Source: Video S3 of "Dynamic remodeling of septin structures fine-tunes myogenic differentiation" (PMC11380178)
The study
The authors examine the septin cytoskeleton, especially Septin9, in mouse C2C12 myoblasts and primary mouse myoblasts as they differentiate and fuse into multinucleated myotubes.

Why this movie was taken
To follow Septin9 live in cells around the time of fusion. The C2C12 cells carry a GFP tag on the C-terminus of endogenous Septin9 (CRISPR/Cas9 knock-in); no knock-down is described. The single grey channel is Septin9-GFP; no nuclear, membrane or actin marker is shown. Spinning-disk confocal, 40x air objective, one panel. Two planes were recorded, one focused on septin fibers and one 0.5 µm above. Imaging began 72 h after the switch to differentiation medium, one frame every 30 min. The printed clock (hours:minutes) runs from 00:00 to 16:00. Scale bar 10 µm.

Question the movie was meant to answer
How is Septin9 distributed in this plane of the cells, and does that change over the recording?

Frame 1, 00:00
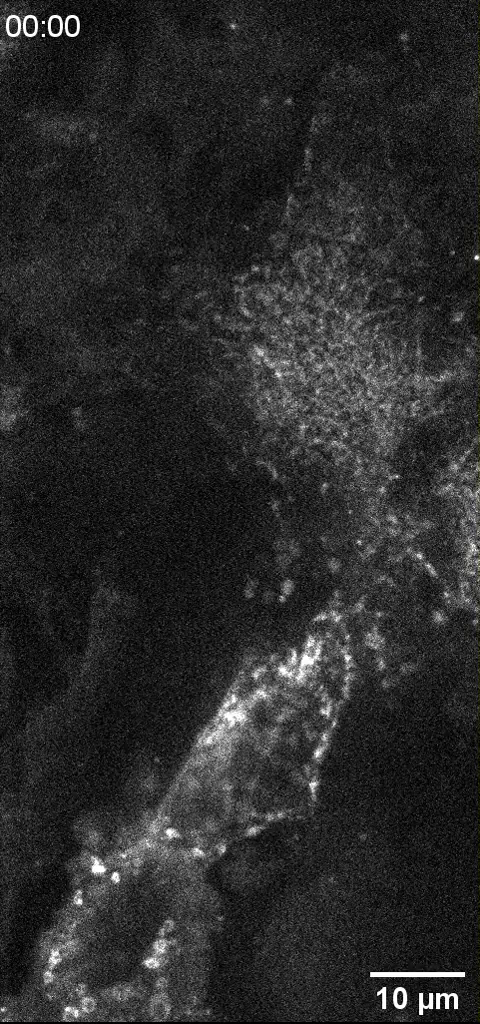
These are C2C12 myoblasts three days into differentiation, when they exit the cell cycle, elongate, align and fuse into multinucleated myotubes. Septin9 normally joins other septins in rod-shaped hetero-oligomers that polymerize end to end into filaments. In other cells these filaments bind actin bundles, microtubules and curved or stressed membrane, stiffening the cortex and acting as scaffolds. Fusion requires cells to rebuild cortex and cytoskeleton, so the experiment asks whether endogenous Septin9 is rearranged as this happens.

At the start, neighbouring cells hold Septin9 in clearly different states. One broad cell carries a dense mesh of short, fine Septin9 filaments and puncta, with few long cables. An angular neighbour concentrates it in coarse patches along one flank and in a beaded line along its margin, suggesting a cortical, membrane-associated pool. In the adjoining cell, Septin9 forms bright clumps and small rings, about 1–2 µm across, around a dim central area that may be the nucleus. Rings could be curled septin filaments or coats on vesicles; this label cannot separate them.

The differences probably reflect unsynchronized differentiation, though cell height relative to the focal plane may contribute. Without membrane or nuclear markers, I cannot tell which cells have already fused.

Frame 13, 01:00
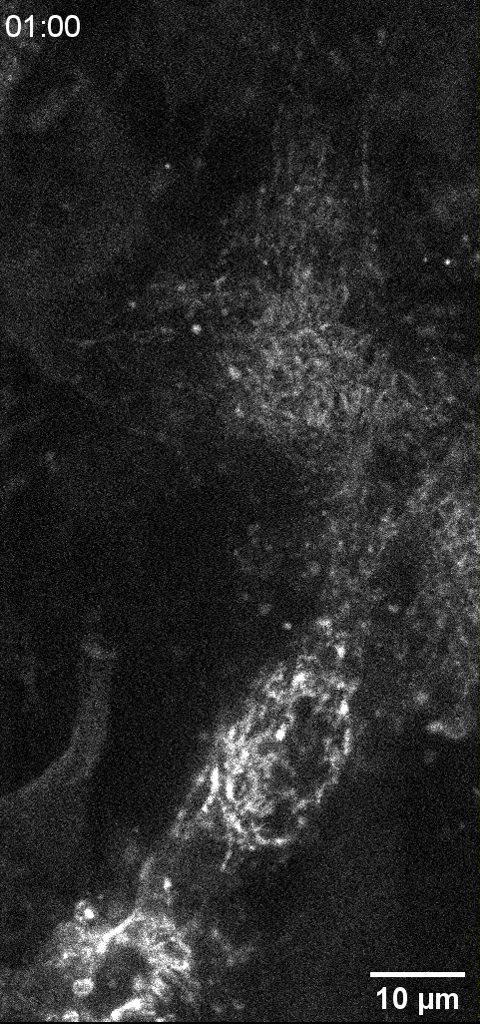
Septin9 in the angular cell changes in this plane within an hour, from coarse flank patches and a beaded margin into an interconnected network of curved filaments. Halfway through, short strands fill the interior and a continuous arc lines the cell's concave edge. By 01:00 that edge is rounder and the strands form a basket around darker pockets, leaving only a narrow, mostly diffuse strip toward the lower cell. The companion basal recording, 0.5 µm away, shows a block of short parallel filaments in this cell throughout, so the whole septin system is not being rebuilt. Existing complexes may be reassembling along cortical actin as the margin retracts, though a change in cell height could bring different filaments into the plane.

The lower cell changes in parallel, gaining thick bars and mesh while keeping some rings. Septin structures now cover much of its formerly dim centre, which weakens my nuclear reading. The broad upper cell keeps its fine mesh but shows faint strands along its tapering end, so remodeling is cell-specific. Nothing here demonstrates fusion.

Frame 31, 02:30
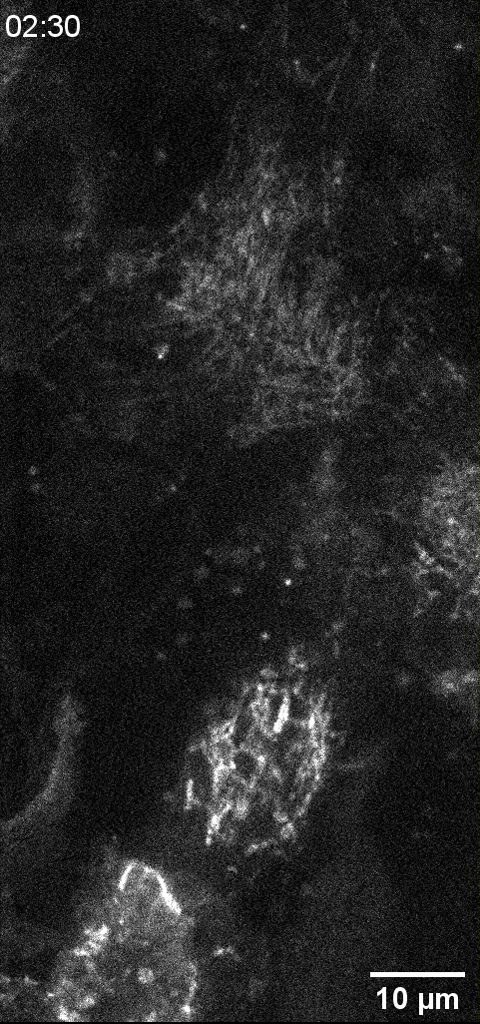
The lower cell is building a Septin9-rich cortex at the end facing the angular cell. In this plane its bars and mesh break up over the first hour, leaving a rounder cell with diffuse signal and a few rings. By 02:30 a thick, continuous arc caps that end. It forms within one frame interval, so existing complexes were probably recruited there. In T cells, septins assist membrane retraction, but this end stays within about 1 µm of its earlier position while the faint strip between the cells fades, so the arc could as well stiffen a front held against its neighbour. The basal recording shows a dense core of short septin rods and rings behind a broad, septin-poor front in this cell, the form its authors describe for the invading partner before fusion.

The angular cell keeps its basket but coarsens it: one bright spot becomes a rod and dark pockets open between the strands, consistent with filament bundling. The broad upper cell combs its fine mesh into roughly parallel filaments, probably following actin, while its lower extension thins. The cell beside it gathers its diffuse mesh into a compact, curled network.

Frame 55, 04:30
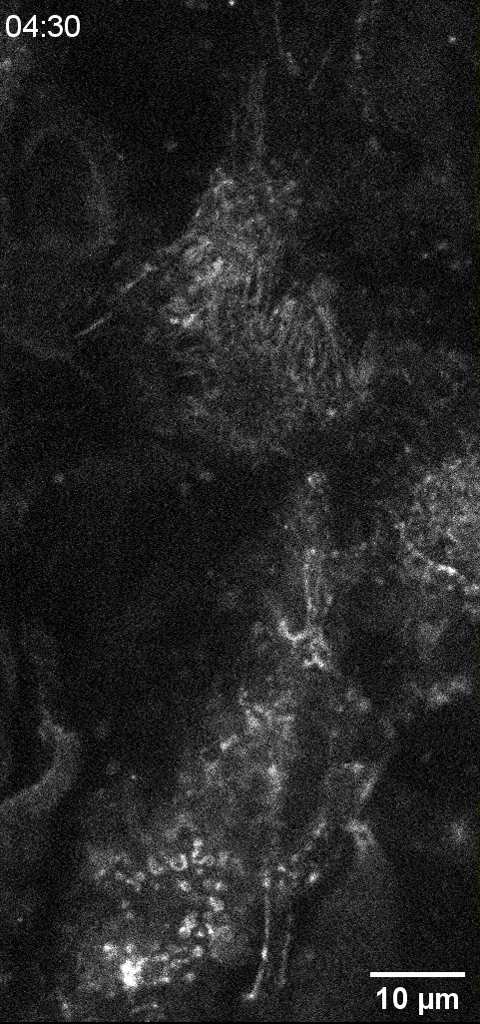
The two lower cells most likely fuse between 03:30 and 04:00. The lower cell's cortical arc is transient: it gives way to diffuse signal with faint striations by 03:00, then returns weaker at 03:30 on a broader, smooth dome facing the angular cell. That cell keeps its basket until then, with more lengthwise strands and thin extensions running past the dome.

By 04:00 the dome margin vanishes and diffuse Septin9 spans the former gap. Above background, diffuse signal falls by more than half where the bright dome stood and, in the basal recording, roughly doubles beside the angular cell's filaments, while an unfused neighbour stays level. Mixing of two cytoplasms predicts this. Clearing the septin-reinforced cortex could ease membrane merger.

The basket dims and fragments in this plane, and by 04:30 rings and curled pieces about 1–2 µm across spread through the lower region. The lower cell already had rings, and the basal filament block survives, so the rings need not be basket debris. Without a membrane marker, one cell spreading over the other remains possible. The broad upper cell keeps its parallel filaments, arguing against a general focus shift.

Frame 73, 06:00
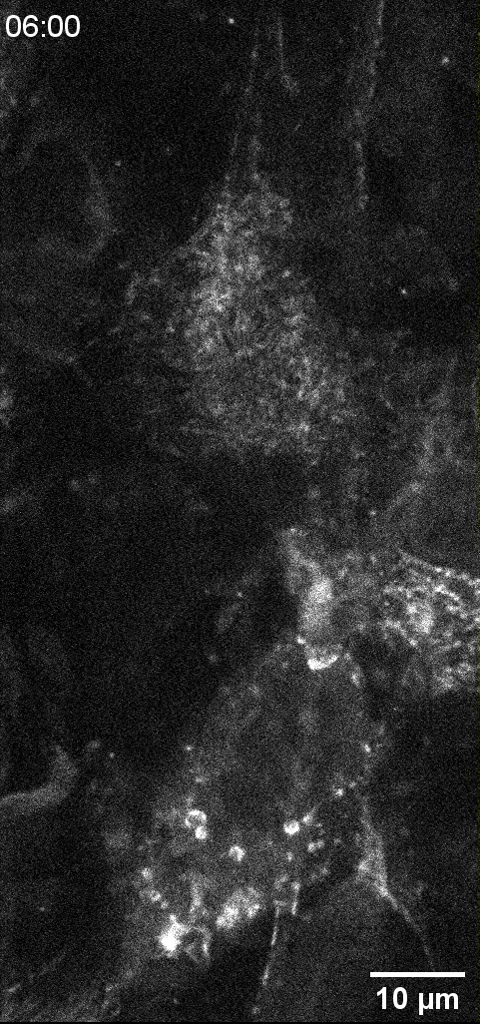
The merged lower body carries Septin9 in this plane as rings and clusters rather than filaments. Its many small, open curls give way to fewer, brighter, mostly closed rings up to about 2 µm across, while its remaining mesh fades to diffuse signal around a dim central area. In other cells, septins released from actin curl into rings, usually under 1 µm, so the larger ones may instead coat vesicles. The filaments persist at the base: in the companion recording the two partners' arrays have joined by 05:30 into one band of short filaments lying mostly across the cell, as expected of a shared cytoplasm.

At its upper end, the branched strands condense by 05:00 into a small U, which persists as a bright cap. Septins are enriched on curved membrane (PMC9982393), so this probably marks a tight neck. The process above the cap is brighter than the body below, but much of that signal is assembled septin, which can stay local, so it does not test cytoplasmic mixing.

The cell beside this process builds a coarse, beaded network and reaches it by 06:00. The broad upper cell loses its parallel filaments to a short, disordered mesh after 05:00, so its alignment was temporary too.

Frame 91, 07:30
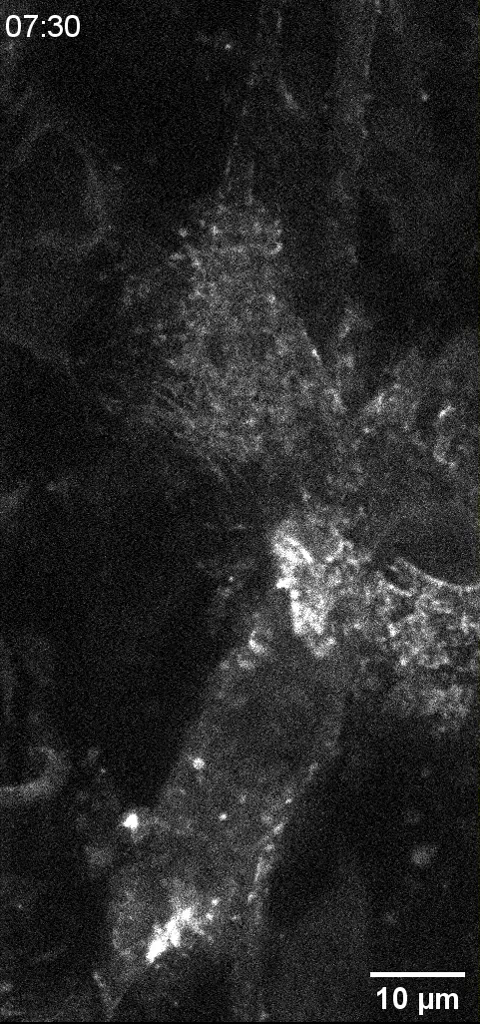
The lower body is clearing septin rings from this plane and elongating, while Septin9 concentrates at its margins and rear end. The large rings of 06:00 are gone by 06:30, leaving small puncta, a beaded line along one flank and a bright cluster at the far end; some rings may have left the plane. By 07:30 the body is narrower and straighter-sided with a diffuse interior, probably as cortical tension reshapes it. The neighbour's bright tip detaches from its flank by 07:00, leaving only a dim body in view. In the basal recording another process, coming from beyond the rear end, reaches the body by 07:30.

At the neck, the U-shaped cap broadens into a coarse, bright mesh that meets the side cell's network. Its edge against the diffuse body is sharp here, but the basal view outlines the side cell separately behind a dim border, while the body's own filaments reach up toward the neck. The cap therefore more likely belongs to the merged body's narrow upper end.

The broad upper cell keeps its fine mesh, and fine filaments fan out along its lower flank, suggesting renewed local alignment.

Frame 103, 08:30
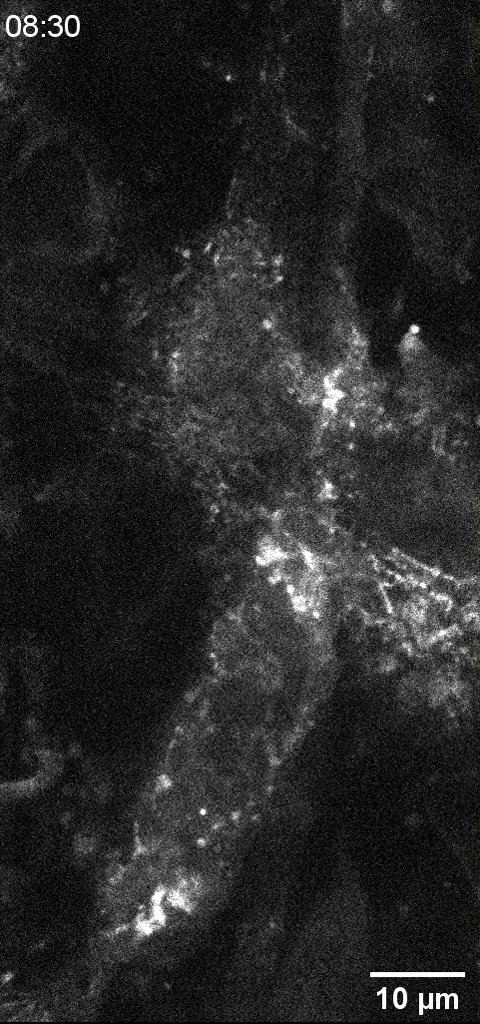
The side cell is converting its Septin9 mesh into straight cables, probably by bundling existing filaments along actin under tension. By 08:00 parallel strands run beside its smooth concave edge, and by 08:30 they are straighter, beaded rods in an open lattice.

Septin9 is also gathering where the broad upper cell meets its neighbours. A loose cluster at its flank brightens into a compact, branched focus, and puncta extend from there toward the neck. In the basal recording, signal now runs from the lower body through the neck to this place and into the slender process beyond, so the focus may mark where the merged cell's front passes beneath the upper cell. Meanwhile the upper cell's interior mesh dims and its filament fan fades, so that alignment was again short-lived.

The lower body tapers further and becomes outlined by beaded Septin9 on both flanks, while its rear cluster persists as a bent bar. At its base the filaments swing from lying across the cell toward running along it, about 25° in the hour, as the body lengthens. That turn resembles alignment along actin stress fibres. The neck cap shrinks.

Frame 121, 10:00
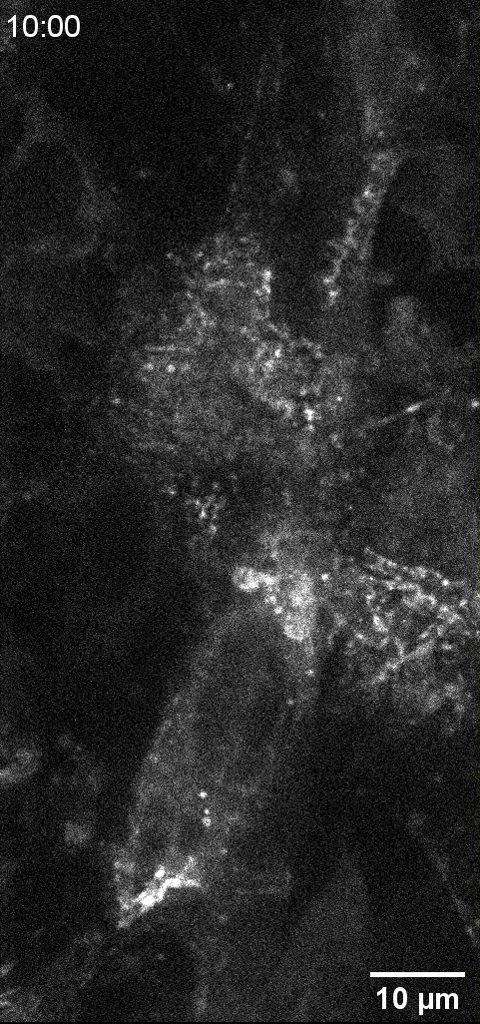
The broad upper cell holds its ground while Septin9 disperses from the focus noted at 08:30. That focus breaks up into puncta by 09:30. The slender process above it narrows to a beaded strand, and by 10:00 a gap separates its bright part from the upper cell. This is not a clean separation: dim signal bridges the gap, and the basal recording shows the process as a broad band continuous with the region below. The process has probably thinned out of this plane rather than let go. The puncta leading toward the neck also vanish. The upper cell's outline does not shrink, and its interior refills with short filaments and puncta, probably from released complexes, though a thicker cell would also look brighter.

A thin Septin9 strand appears beside this cell at 09:00 and straightens by 09:30, resembling a retraction fibre under tension.

At the neck, one curved bar brightens at 09:00, then dissolves into smoother patches and a rounded cluster. The lower body loses most of its beaded outline while its rear bar straightens, and its basal filaments settle lengthwise. A dim process meets its rear beside the bar; at the base the two look continuous by 10:00, possibly another fusion partner. The side cell's cables persist in a more crossed, beaded lattice.

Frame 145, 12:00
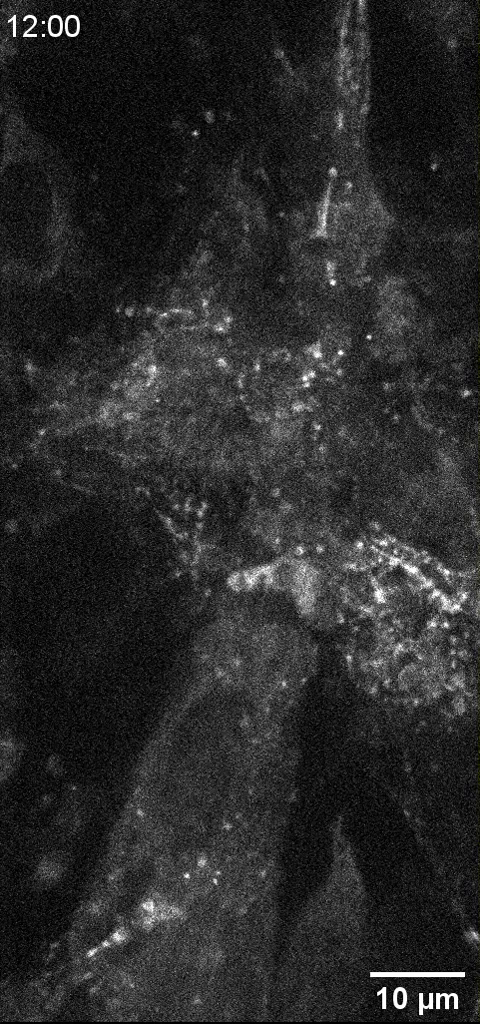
The slender process fills out again in this plane beside the broad upper cell, and Septin9 assembles briefly where they meet. By 10:30 its tip has widened into a mesh and closed the gap. By 11:00 a beaded Septin9 outline, about 7–8 µm across, frames the adjoining shoulder. It opens into arcs by 11:30 and puncta by 12:00. This probably marks local cortical remodeling around the contact or an overlap, since the basal recording shows the process and the region beneath it as one broad band. The process itself swaps mesh for diffuse signal and one straight rod, with parallel strands farther up, consistent with bundling along actin.

The upper cell spreads a tapered extension away from the contact as its mesh dims.

The lower body widens and extends past its rear bar, which thins and fragments. The dim process that met this end now forms one broad, straight-sided body with it in both planes, so a second partner has probably merged, although overlap is not excluded. Its basal filaments keep running lengthwise, so the body holds its alignment as it grows. A dark gap opens beside the neck, but the cap persists. The side cell thickens cables along its upper edge while the rest becomes beaded mesh.

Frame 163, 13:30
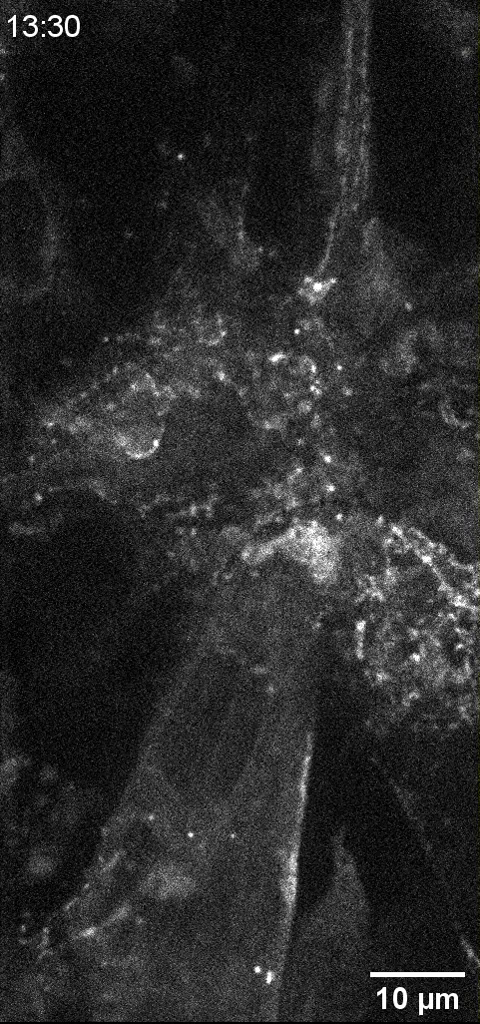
The lower body is rebuilding a Septin9-reinforced cortex along one side. A short bright stretch appears by 13:00 on its flank facing the gap and extends by 13:30 into a straight line 20–25 µm long. The opposite flank stays weak, so this is one-sided assembly, probably along actin under tension as the cell elongates. The basal recording gains lengthwise filaments on the same side, so the line may be the upper edge of a taller septin bundle. The rear bar fades meanwhile, but the frames cannot show that its septins moved to the flank. A smooth dim oval, about 9 by 15 µm, is now sharper inside the body and is plausibly a nucleus; a second, fainter one lies nearer the rear.

The slender process extends its rod into a long cable by 12:30. The cable then dims and splits into parallel strands ending in a compact focus, consistent with anchorage at the contact. Septin9 puncta now run from there across the upper cell toward the neck, while that cell's central mesh clears and a curved arc forms.

The neck cap condenses into a broad patch with a sharp lower edge. At the base, diffuse signal continues past this level, so the cap need not close the body off. The side cell keeps its edge cables.

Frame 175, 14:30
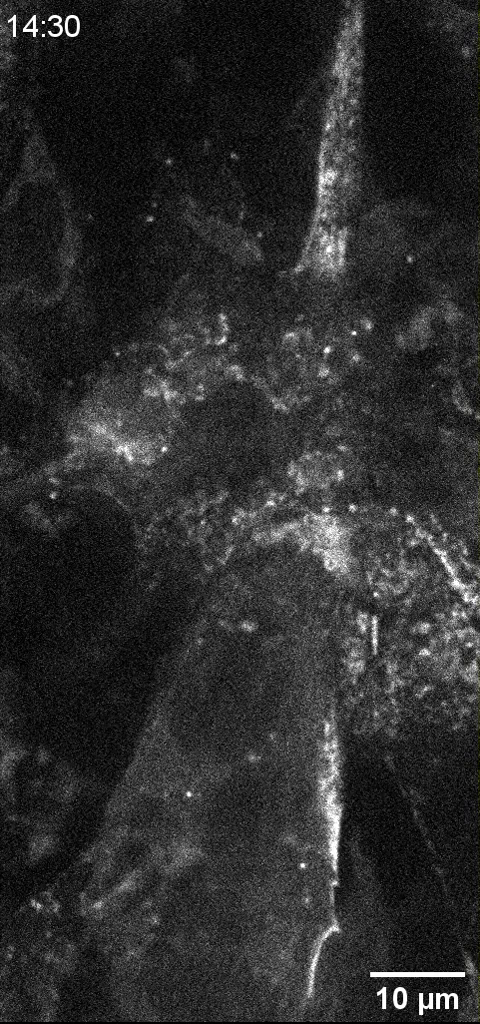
The lower body is widening, and its Septin9-reinforced flank moves outward with it. The line lengthens to about 30 µm by 14:00, then becomes thicker and rougher by 14:30 while advancing about 3–4 µm in the hour. My link to cell elongation now looks too narrow: this cortex stays reinforced while the cell spreads sideways. A sharp kink with a curved stretch behind it appears by 14:30 where the flank meets a small pointed neighbour, probably because the edge is pinned there. Higher up, the gap to the side cell closes, bringing the cells together or overlapping them.

The slender process loses its compact focus by 14:00, and its parallel strands become a dense, granular mesh with a broad, striated end. Its proposed anchorage was therefore transient.

The upper cell's arc dissolves into a diffuse patch by 14:30, while the side cell keeps an edge cable and its interior breaks into finer mesh. The neck cap stays sharply bounded in this plane. In the basal recording the body's lengthwise filaments thicken and spread across its width, so this cell is adding septin at its base as it widens.

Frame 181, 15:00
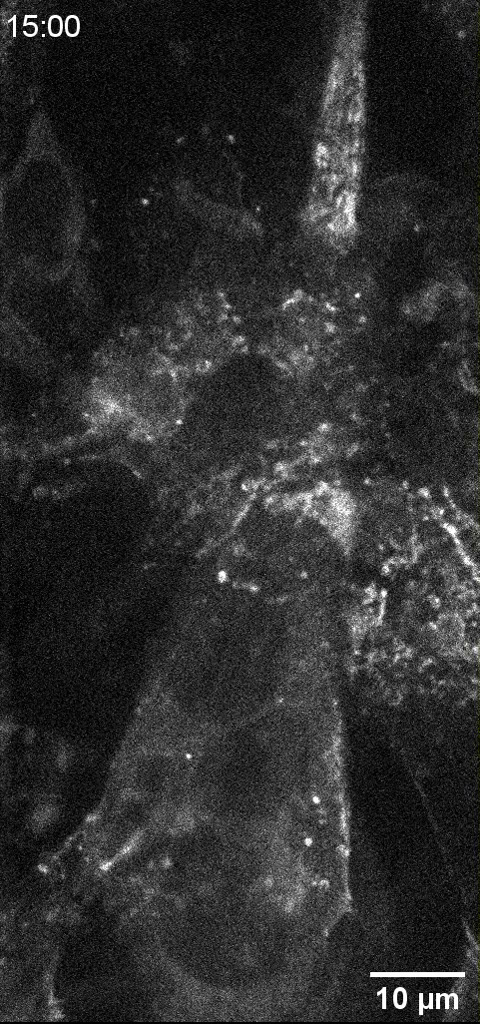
The lower body loses its heavy flank line from this plane while it keeps spreading. The thick, rough Septin9 line thins within 30 minutes to a fine, smoother edge roughly 1 µm farther out, still cornered at the kink, although the curved stretch behind it is mostly gone. Bright puncta now lie just inside this flank, plausibly fragments of the cortical assembly. The basal recording still shows a dense lengthwise bundle along this side, so septin support has probably shifted toward the base rather than vanished. On the opposite side, a beaded edge runs to a pointed corner beside a short bar, suggesting new anchorage and tension there.

Three dim ovals, about 10 µm across, now lie in a row along this body with brighter cytoplasm between them. They look like nuclei excluding Septin9, which makes this body most likely a young multinucleated myotube.

The slender process draws back about 2–3 µm from the upper cell in this plane, and its end becomes blunt and packed with coarse, lengthwise Septin9 strands; its basal part stays extended. Beside the neck, a straight filament several micrometres long assembles, while the sharply bounded cap persists. The side cell's fine mesh coarsens again into short bars.

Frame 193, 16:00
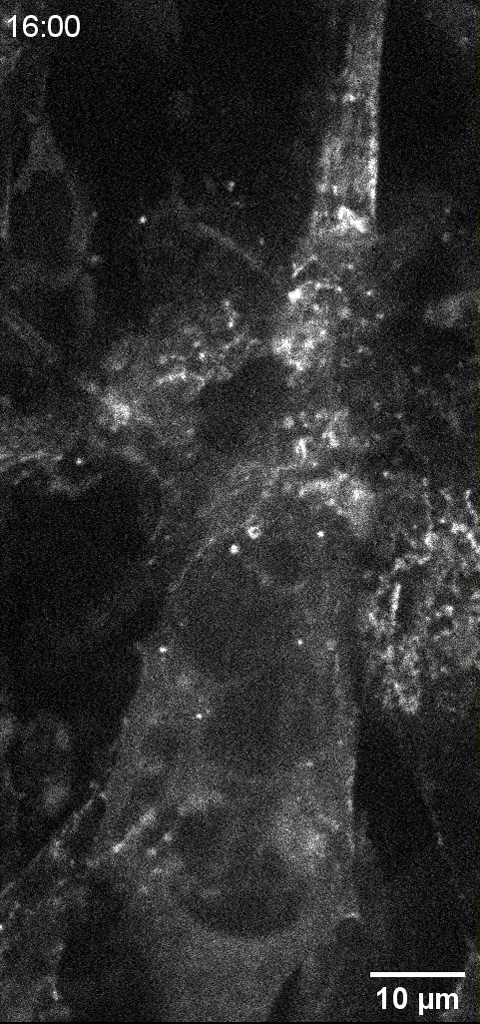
Septin9 reassembles where the slender process faces the upper cell, probably at a renewed contact. By 15:30 scattered puncta there condense into a hooked filament and a compact patch, while cables line both sides of the process. By 16:00 the patch brightens, a dense band forms at the process tip, and short arcs occupy the gap. The drawing back in this plane has stalled.

The lower body's flank line becomes faint and the puncta inside it are gone by 15:30, yet the edge holds, with the basal bundle still alongside. Three dim ovals persist along this body, which continues to fit a multinucleated myotube; a nuclear marker would be needed to settle it.

The neck filament gives way to fine strands along the body's shoulder as the cap dims. The side cell draws about 2–3 µm away, keeping its mesh and bar.

Across 16 hours, the neighbours cycle Septin9 locally among mesh, puncta and cables. The merged body does show a direction: bright assemblies in its region fall to roughly a tenth in this plane, while in the basal recording they nearly triple and turn from crosswise to lengthwise. The cell therefore appears to concentrate its septin filaments at its base as it fuses and elongates.

